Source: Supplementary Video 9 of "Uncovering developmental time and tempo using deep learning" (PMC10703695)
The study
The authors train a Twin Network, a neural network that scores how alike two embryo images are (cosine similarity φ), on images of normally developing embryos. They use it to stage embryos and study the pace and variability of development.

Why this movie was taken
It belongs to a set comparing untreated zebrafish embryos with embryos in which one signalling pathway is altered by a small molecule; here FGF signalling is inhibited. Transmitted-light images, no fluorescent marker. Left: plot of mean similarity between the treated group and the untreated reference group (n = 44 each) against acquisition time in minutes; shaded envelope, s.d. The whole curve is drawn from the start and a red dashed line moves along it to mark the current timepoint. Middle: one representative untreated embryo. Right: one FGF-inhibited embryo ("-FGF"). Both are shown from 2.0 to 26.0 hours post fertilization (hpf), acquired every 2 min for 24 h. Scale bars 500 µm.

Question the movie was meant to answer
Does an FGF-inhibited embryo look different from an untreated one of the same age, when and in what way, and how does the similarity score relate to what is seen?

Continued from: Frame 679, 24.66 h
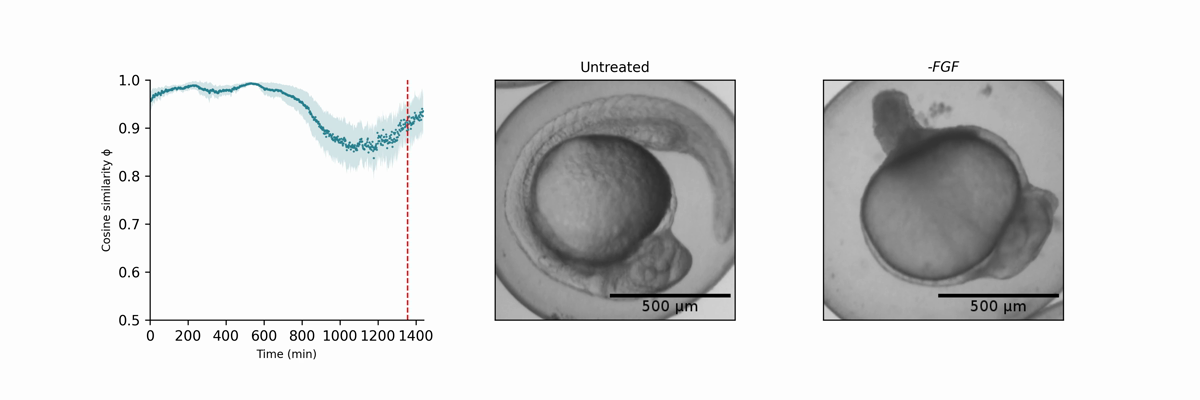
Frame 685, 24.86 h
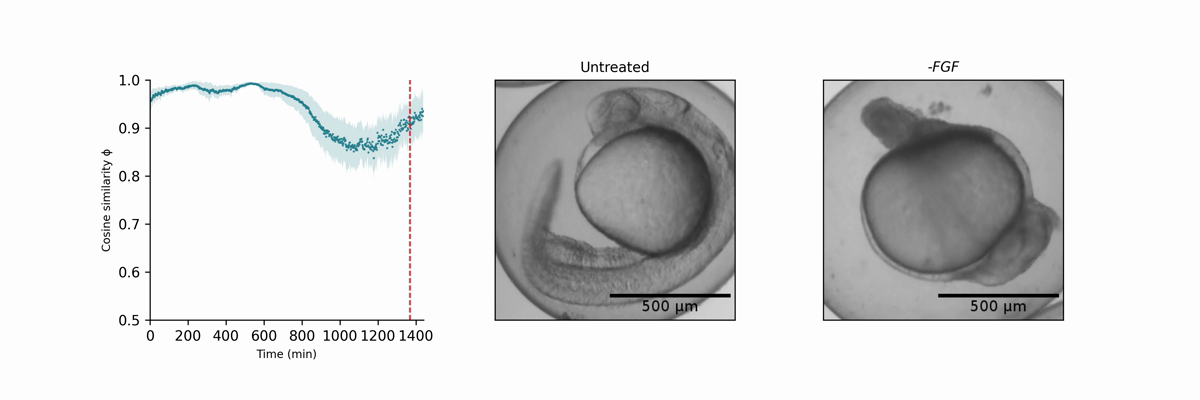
The untreated embryo goes through another bout of movement. Its tail first swings closer to the head. By 24.80 h the trunk is strongly bent and foreshortened, with the tail tip hidden, and by 24.86 h the body has uncoiled with head and tail reversed in the chorion. This order, bend then new posture, supports coiling as the force that turns the embryo, although part of the apparent bend comes from viewing it mid-roll.

The treated embryo also moves, more strongly than before. By 24.80 h its knob swings upright; by 24.86 h it has tipped over the other way and looks shorter, while the yolk shifts by nearly 30 µm and the paler bulge moves the opposite way round it. The nearby granules and chorion stay put, so the embryo itself moved. This is the same tipping seen at 23.13 and 24.06 h, now preceded by a swing the other way. The whole embryo is rocking, because knob, yolk and bulge move together, but the repetition favours a weak contraction, perhaps from residual muscle, as its cause. It still shows no clear somites, tail or eye. Group similarity stays near 0.91.

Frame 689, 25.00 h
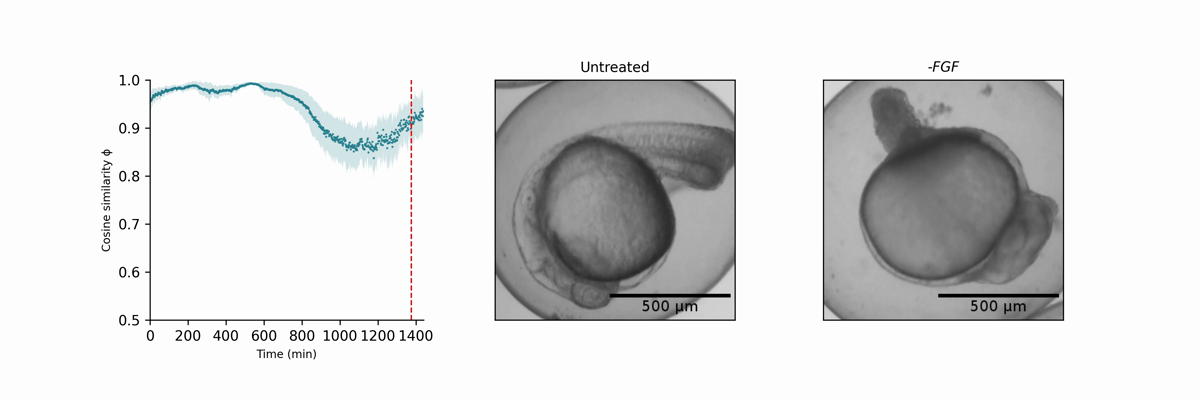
The untreated embryo goes through another bout of coiling. Its tail folds across the yolk to reach the head by 24.93 h, and by 25.00 h the whole animal has turned with its trunk bent the other way and its tail tip hidden. The turn also exposes a small oval behind the eye containing dark dots, probably the otic vesicle and its otoliths. From other work, Fgf3 and Fgf8 help induce the ear.

The treated embryo rocks back: between 24.86 and 24.93 h its opaque knob swings upright again, the yolk returns by nearly as far as it had shifted, and the paler bulge moves back too, while the granules stay put. The tilt therefore lasted no more than a few minutes, and the body came back close to its starting position. Together with the two earlier reversible movements, this makes passive settling unlikely and a weak twitch plausible, perhaps from residual muscle in the posterior mass, although no contraction is resolved. No ear is evident, but the view is too poor to call it absent. Group similarity stays near 0.91.

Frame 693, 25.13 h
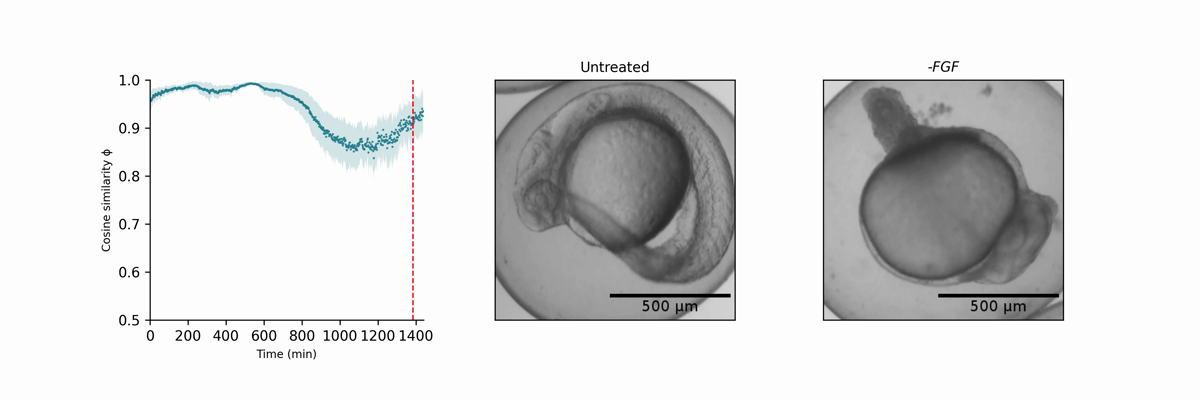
The untreated embryo coils and turns again, and the tail changes shape relative to the yolk as well as rotating with it. From the hidden, bent posture at 25.00 h, the tail has swung free and the embryo has reversed by 25.06 h, with the tapered tip exposed near the head and segmental texture running far toward it. By 25.13 h the animal has flipped back and folded its tail across the yolk to the eye. Alternating contractions of left and right trunk muscle probably drive this. The new view shows the oval with dark spots again, well behind the eye, supporting its identity as otic vesicle; the pale, thin-roofed space between them is probably the hindbrain ventricle.

The treated embryo makes no abrupt movement. Its knob leans over by only a few micrometres, as part of a slow drift since 25.00 h rather than a sudden step, and its yolk outline and paler bulge hold still. That looks more like gradual change in the knob's shape or position than like the brief, reversible rocking at 24.8 to 24.9 h, so it adds no evidence of muscle activity. Group similarity stays near 0.91 across these very different anatomies.

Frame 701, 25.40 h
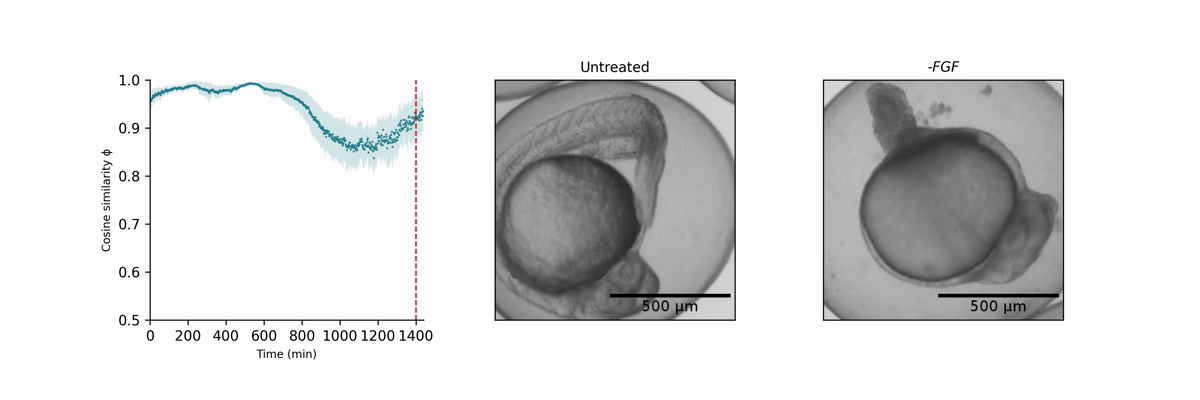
The untreated embryo keeps coiling and now probably shifts its whole chorion. Its tail, folded across the yolk at 25.13 h, is clear of it by 25.23 h. By 25.36 h the animal has turned, the chorion has moved with it, and the tail bends sharply back toward the head; this posture is almost unchanged at 25.40 h. From other work, a single coil lasts about a second, so a bend kept for 2 minutes is more likely a resting posture confined by the chorion than one sustained contraction. That also applies to the fold I described at 25.10 to 25.13 h: the change of posture, not the held bend, is the evidence for muscle activity. The side view shows regular chevron-shaped somites, the muscle blocks that supply this force.

The treated embryo's knob and bulge show no clear change, so the suspected twitches are at most occasional. It still lacks a recognizable trunk or tail, yet group similarity remains about 0.91 to 0.92.

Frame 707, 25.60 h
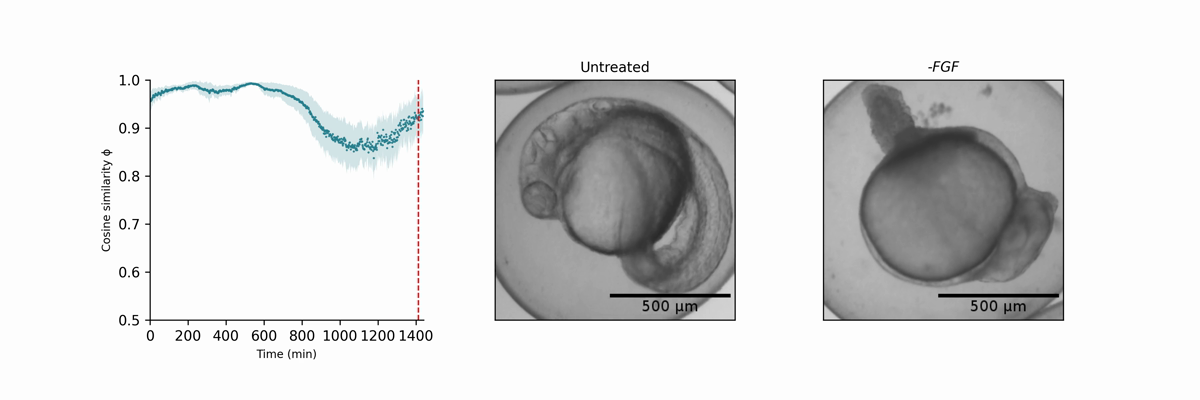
The untreated embryo makes another run of turns, and the first looks different from those that follow. By 25.47 h the sharp tail bend has relaxed into a smooth curve. By 25.50 h head, yolk and tail have swung round together, with the tail tip still close to the head, so most of that step is whole-body rotation. By 25.60 h the animal has reversed and tucked its tail under the yolk, so posture has changed too, probably through further coiling in the unsampled gap.

The new view opens up the head: the rounded eye lies at the front, the otic vesicle well behind it, and pale, sharply folded spaces between them are probably brain ventricles. One constriction may be the midbrain-hindbrain boundary, where, from other work, Fgf8 helps organize the neighbouring midbrain and cerebellum.

The treated embryo does not visibly change. Its paler bulge contains rounded internal contours that could be rudimentary brain or eye, supporting a head identity without proving it. Group similarity is about 0.92.

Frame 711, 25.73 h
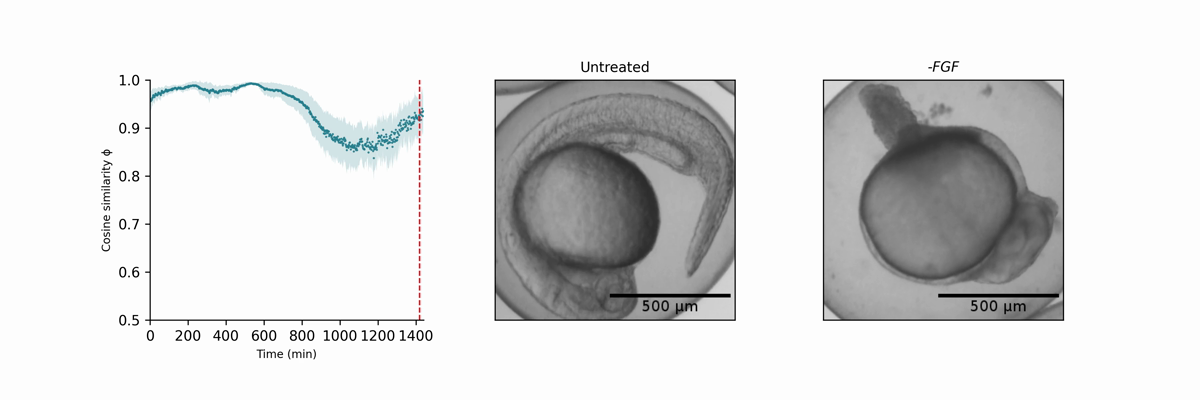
The untreated embryo turns again, and this time its tail uncurls away from its head. By 25.63 h the body has rotated head first around the chorion, and the tail lies folded under the yolk, bent sharply just behind the yolk extension. By 25.73 h head and yolk have rotated a little further while that bend has opened, leaving the tail nearly straight and free. The tail moves relative to the trunk, which again fits muscle-driven coiling and relaxation.

This side view shows the yolk extension ending where the free tail begins, about where, from other work, the anus forms. Segmental texture runs most of the way down the tapered tail, so segmentation is probably nearly finished, the outcome that FGF-dependent posterior progenitors normally support.

The treated embryo does not visibly change: knob, bulge and rounded yolk persist without a recognizable tail. Group similarity is still about 0.92, so the late score does not capture this missing anatomy.

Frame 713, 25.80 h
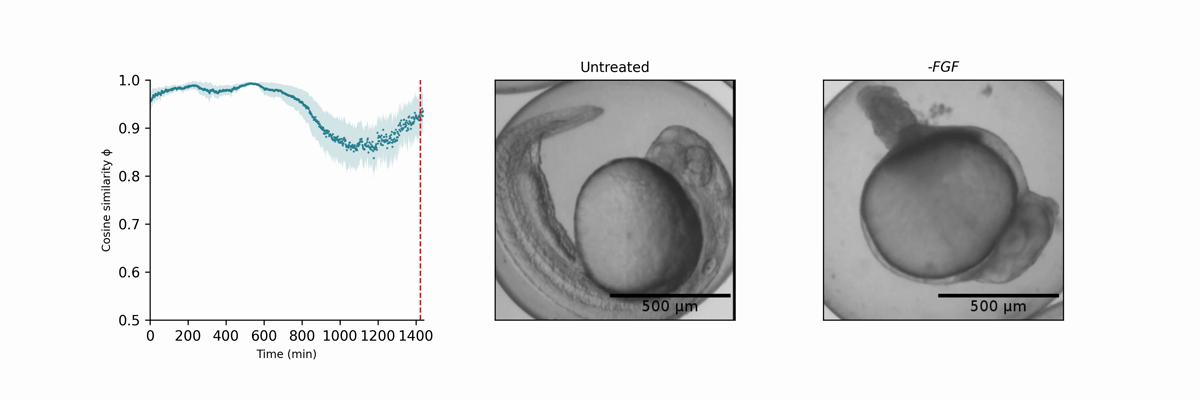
The untreated embryo makes one fast turn, then rests. Within about 2 minutes of 25.73 h, head, yolk and trunk have swung round together by nearly half a circle, and this posture then holds to 25.80 h. The head-to-tail curve keeps the same handedness, so the animal has rotated in its chorion rather than flipped onto its other flank. Its nearly straight tail now bends toward the head, so some flexion accompanied the turn; a coil pushing against the chorion probably powered it, but falls between samples.

The turn exposes eye, lens and the otic vesicle with dark otoliths in one view. Only some four or five ear lengths separate eye from ear. From other work, this gap shortens as the head straightens, and the present distance fits an embryo soon after 24 hpf, so untreated development looks on schedule.

The treated embryo shows no change in knob, bulge or yolk. Group similarity stays near 0.92, still at odds with its missing trunk and tail.

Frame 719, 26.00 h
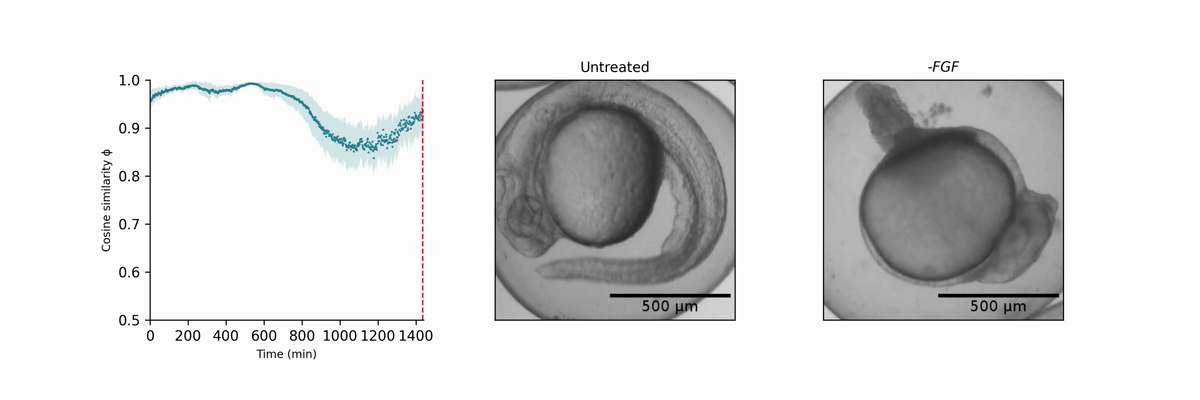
The untreated embryo keeps moving to the end, swinging between two nearly opposite postures. By 25.87 h head and tail have exchanged places by rotation; by 25.93 h the animal has turned back and rolled slightly, showing the head obliquely; by 26.00 h it has returned almost exactly to the 25.87 h posture. Coils probably drive these turns, while the chorion limits where the body can rest. The rolled view shows small, regular somite blocks nearly to the tail tip, strengthening the case that segmentation is almost finished.

The treated embryo shifts by only about 10 µm, near 25.87 h. Its knob, about 0.2 mm long at 21 h, is now nearly 0.3 mm, with a paler fringe round a dark core, so it has grown or straightened slowly and is probably a stunted posterior body. Across the movie this embryo looked much like the untreated one through epiboly and early axis formation, then failed to form a segmented trunk, yolk extension or recognizable tail. From other work, FGF inhibition causes loss of mesoderm and tail tissue (PMC10250202). Group similarity tracks that divergence down to about 0.86, but its recovery to about 0.93 does not reflect recovery in this embryo; the Nodal- and Wnt-inhibited groups rise late too, so the reference's poses or weak late-stage discrimination probably contribute.

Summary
Each embryo begins at 2 h as dividing cells on one large yolk cell. In both, cleavage gives a smooth cap that domes and spreads over the yolk. The untreated rim is even by about 9 h; in the treated embryo a last patch, probably bare yolk, closes by about 10.4 h. Tissue then gathers into an axis (10–12 h). FGF inhibition blocks none of these visible steps.

The untreated embryo then segments and extends. Somites are visible by 12.5–13 h, the tail bud lifts off the yolk by 15 h and becomes a free tail by 17.8 h, and the yolk extension slims by 20 h. From about 20.4 h it turns almost continually, and bends from 22 h on show that the trunk muscle probably works. Eye, otic vesicle and brain furrows are recognizable by 24–25 h.

The treated embryo instead builds an opaque knob, probably its stunted posterior end, and a paler bulge, probably the head. From about 16 h a flat band across the yolk joins them, probably a short trunk axis. It forms no recognizable tail, yolk extension or clear somites. From other work, FGF inhibition causes loss of mesoderm and tail tissue (PMC10250202), which would explain this pattern.

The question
Yes, the embryos differ, but the movie answers the question only partly. They match broadly through 12.16 h, where orientation limits comparison; differences grow by 15.17 h and are unmistakable from 17.84 h. At 23.93 and 26.00 h the treated embryo lacks a recognizable segmented trunk and tail.

Group similarity slips from 0.99 at about 550 min, falls fastest at about 830–930 min and levels off near 0.86 from about 1,050 to 1,200 min, tracking tail failure. It then rises to about 0.93 without recovery in this embryo. The small dip near 8 h is matched by the BMP-inhibited group, and the late dip and rise also occur with Nodal or Wnt inhibited, so those parts of the curve are probably not specific to FGF. The greater depth of the late fall than in those two groups is the better sign of this defect. One tilted embryo per group cannot show how typical the defect is, or identify the cells responsible.

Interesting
First, the treated embryo rocked briefly at about 23.1, 24.1 and 24.8–24.9 h: the knob tipped, yolk and bulge shifted by up to about 30 µm, and all returned within minutes while outside debris stayed put. Residual muscle may twitch, but no contraction is resolved, so my confidence is moderate at best. Fast side-view imaging with a muscle reporter and a drug blocking neuromuscular transmission would test this.

Second, granular material gathered beside the knob from about 19.5 h, while the knob itself slowly lengthened. The granules may be shed or dying cells; I am moderately sure they are cellular, but less sure of death. Acridine orange or active caspase-3 staining, with timed inhibitor washout, could show whether posterior cells die and when FGF protects them.

Third, the treated yolk stayed mostly round where the untreated yolk narrowed under the posterior trunk. Trunk tissue may shape the yolk extension, but the yolk's own surface layer also matters: knocking down *rbp4* there shortens or removes the extension (PMC2198918). FGF inhibition could act through either, and my confidence is moderate. Imaging labelled trunk and yolk membranes while locally ablating posterior tissue in untreated embryos would separate these causes.

